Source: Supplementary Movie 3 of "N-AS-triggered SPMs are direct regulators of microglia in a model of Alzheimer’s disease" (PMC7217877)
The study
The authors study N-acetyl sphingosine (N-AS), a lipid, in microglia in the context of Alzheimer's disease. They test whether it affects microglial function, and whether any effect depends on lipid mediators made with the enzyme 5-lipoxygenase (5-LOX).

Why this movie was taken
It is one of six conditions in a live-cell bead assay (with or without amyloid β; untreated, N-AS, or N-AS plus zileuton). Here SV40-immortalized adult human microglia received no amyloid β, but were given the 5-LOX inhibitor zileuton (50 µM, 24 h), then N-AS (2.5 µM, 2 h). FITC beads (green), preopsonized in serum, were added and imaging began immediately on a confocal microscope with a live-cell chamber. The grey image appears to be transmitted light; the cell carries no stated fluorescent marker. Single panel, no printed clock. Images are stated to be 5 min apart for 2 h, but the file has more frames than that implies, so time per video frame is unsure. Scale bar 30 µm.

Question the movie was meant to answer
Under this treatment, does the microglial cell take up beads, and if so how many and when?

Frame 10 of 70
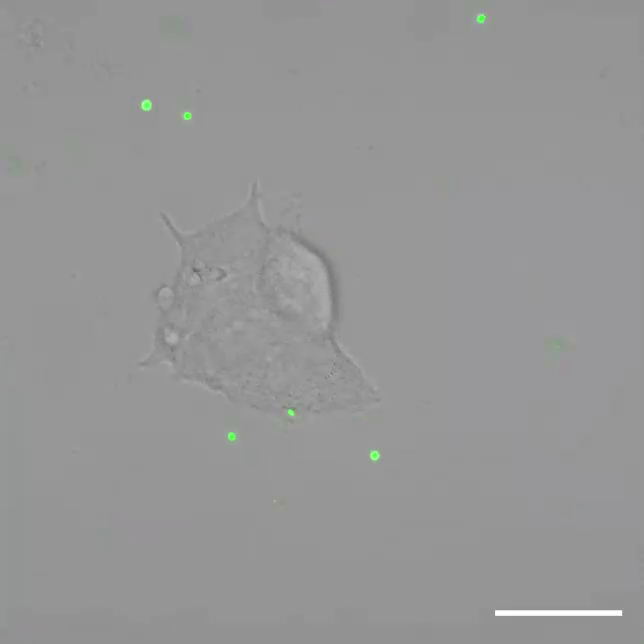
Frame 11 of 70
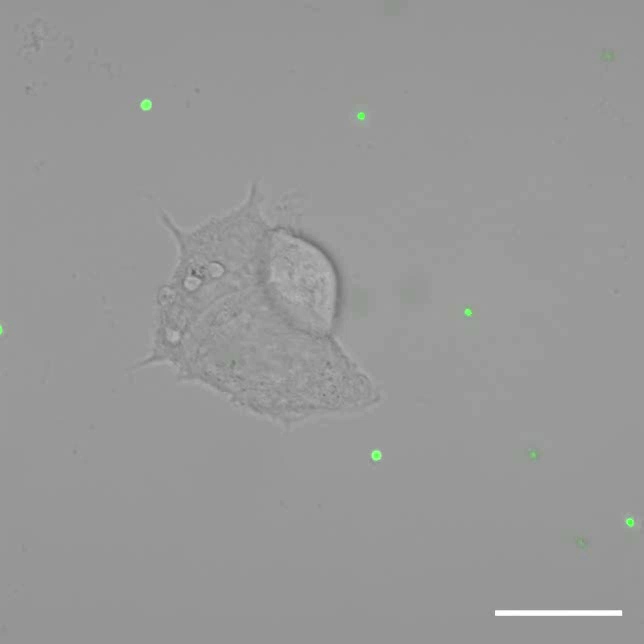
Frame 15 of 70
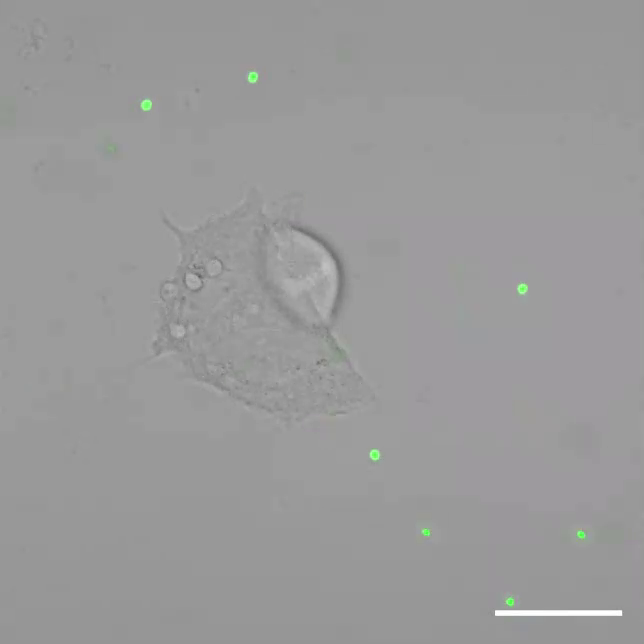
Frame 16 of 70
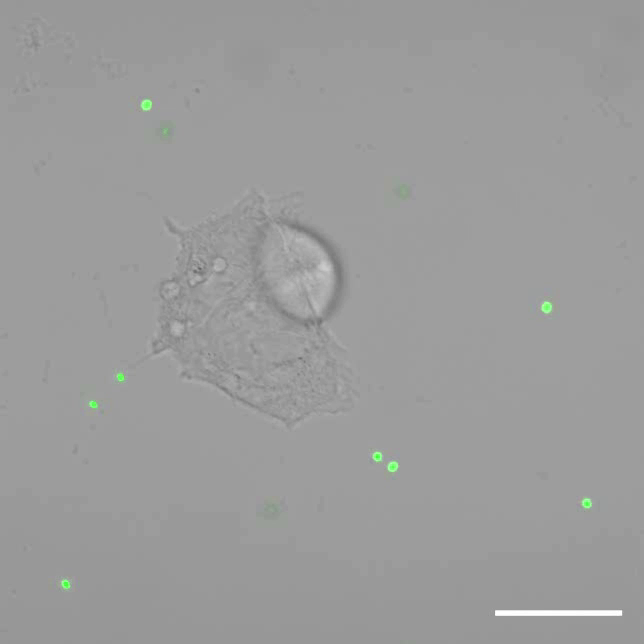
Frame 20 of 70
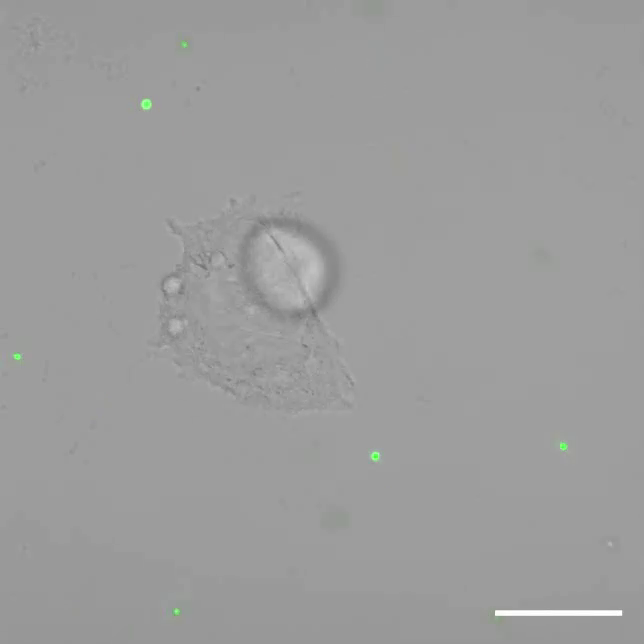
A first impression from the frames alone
The cell appears to divide in a dome while most of its spread sheet stays attached. Seen: a dome rises where an oval, probably nuclear, region lay. It rounds to about 22 µm, elongates (23), pinches (25–26), and both lobes sink back by about frame 38. The wide, thin sheet with its projections stays spread throughout. A taut line through the dome continues the flat flank, so the rounded body overhangs an edge that is still attached. I see no second nucleus in the sheet while the dome is up, which argues against a separate cell sitting on a non-dividing one. Known: adherent cells usually round up with retraction fibres, though some stay partly spread. Inference: rounding is confined to the nuclear region and the footprint is kept, which would let a phagocyte divide without giving up its territory.

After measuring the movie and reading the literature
A dividing dome on a still-spread microglial sheet
In one movie, a rounded body rises at one edge of a flat cultured human microglial cell, pinches in two and sinks back while the flat part stays spread, but transmitted light alone cannot show whether the sheet is part of the dividing cell or a second cell next to or under it.

The deciding tests, a DNA label, a membrane label with z-stacks and an attachment image, do not exist for this movie, so whether one cell or two is shown stays open. What follows rests on one event in one of six movies.

What is seen: a rounded body rises at the outer flank of this microglial sheet from frames 4-6, is a sphere by 18-21, elongates at 23, furrows at 25-26 and flattens as two lobes by 35-38. The occupied area stays near 1,900-2,400 um2 and then grows to about 2,700 um2 (one leaked frame excluded). Vacuoles and granules in the sheet remain. The dome's bright-to-dark edge measures 16-18 um, below the 22 um claimed. Mitosis is inferred from shape, but little else makes an ordered furrow and two similar lobes.

The first reader argued for one cell because no second nucleus is visible in the sheet. That is weak, since my nucleus test also failed on a nucleus plainly visible in Movie 1. Several features suit two overlapping cells at least as well. The dome is about as large as Movie 1's dividing cell, which shows no sheet, although that cell is partly out of view. The sheet does not go smooth. Before rounding, a body about 26 um wide by eye has its own lower outline and bulges past a separate straight edge. A straight line crosses the dome in frames 20-23, and averaged images hint at an oval in the sheet. Against this, there is no definite membrane, no cell was seen arriving, the lobes leave no lasting border, and the line's continuation along the flank measured too noisy to confirm. I put overlapping cells at 55% and one partly rounded cell at 40%.

Time is uncertain too. About 42 distinct images and the figure's labels imply about 2.8 min per image, so bulge to furrow takes about 30 min, or 55 min at the stated 5 min.

The paper prints the dome: it is the 30-min panel for zileuton plus N-AS in Supplementary Fig. 6e, uncommented in the legend and in the text, supplement and review passages found. The representative example is therefore a field in division, a modest caveat for reading bead uptake from it.

Division that keeps interphase shape is known: isomorphic division in motile endothelial and other mesenchymal-like cells (PMC7619237), though those cells avoid rounding. If this is one cell, local rounding beside a retained lamella would be a new case of a known kind. Cause, mechanism, any territory-keeping benefit and any drug effect are untested; of the two divisions seen, one kept a sheet and one, in the visible part, did not.

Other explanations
One cell, partial rounding with the sheet retained: about 40%. For: the dome arises at an oval, probably nuclear, region; footprint nearly constant; no clear second nucleus; no arrival of another cell. Against: points 1-6, all indirect; the only other division seen (1 of 1) shows no sheet in the visible part.
Interphase bleb or blister: about 4%. Against: ordered furrow and two similar lobes.
Binucleate outcome (incomplete cytokinesis) within the one-cell reading: possible, since no two separate outlines are resolved by frame 70; untestable without labels.
Focus, drift or splicing artefact: about 1%. Settled beads stay put and shape changes progress across distinct images; repeated frames affect only timing.
Zileuton or N-AS effect: untested; one event, no rate to compare.

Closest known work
Nearest opened: PMC7619237 (passages read), isomorphic division. Motile endothelial and other mesenchymal-like cells keep interphase shape and filopodia through mitosis. Same: shape and projections kept. Differs: those cells evade rounding and are elongated, whereas here one part rounds fully; its 2D-cultured endothelial cells round classically; no microglia in the passages read. Left as new, only if this is one cell: full local rounding beside a retained wide lamella, in one microglial-line cell.
Abstracts only, not opened: PMC4949487, mitotic focal adhesions in HeLa shape the furrow; attachment during division is the same, no wide sheet retained. PMC10104879, PMC9106588, PMC6122981, adhesion loss and rounding at mitotic entry, the rule this would depart from. PMC4696517, MDCK cells escape micropillar confinement, divide and both daughters return; similar only in outline. PMC9556904, morphology of dividing microglia after kainic acid by immunohistochemistry; no live spread sheet in the abstract.

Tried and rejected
Granularity map as a nucleus finder: failed its positive control, since a visible nucleus in Movie 1 was not cleanly picked out, so absence of a second nucleus in the sheet means little. Averaged band-passed images: suggestive arcs only. Extrapolating the dome line to the lower flank: too noisy to prove one continuous edge. Volume argument (20 um sphere about 4,200 um3): not decisive, because sheet thickness is unknown and one large cell could hold both. Image-difference count of repeats replaced by bead positions. Literature search on reticular adhesions found nothing on target.

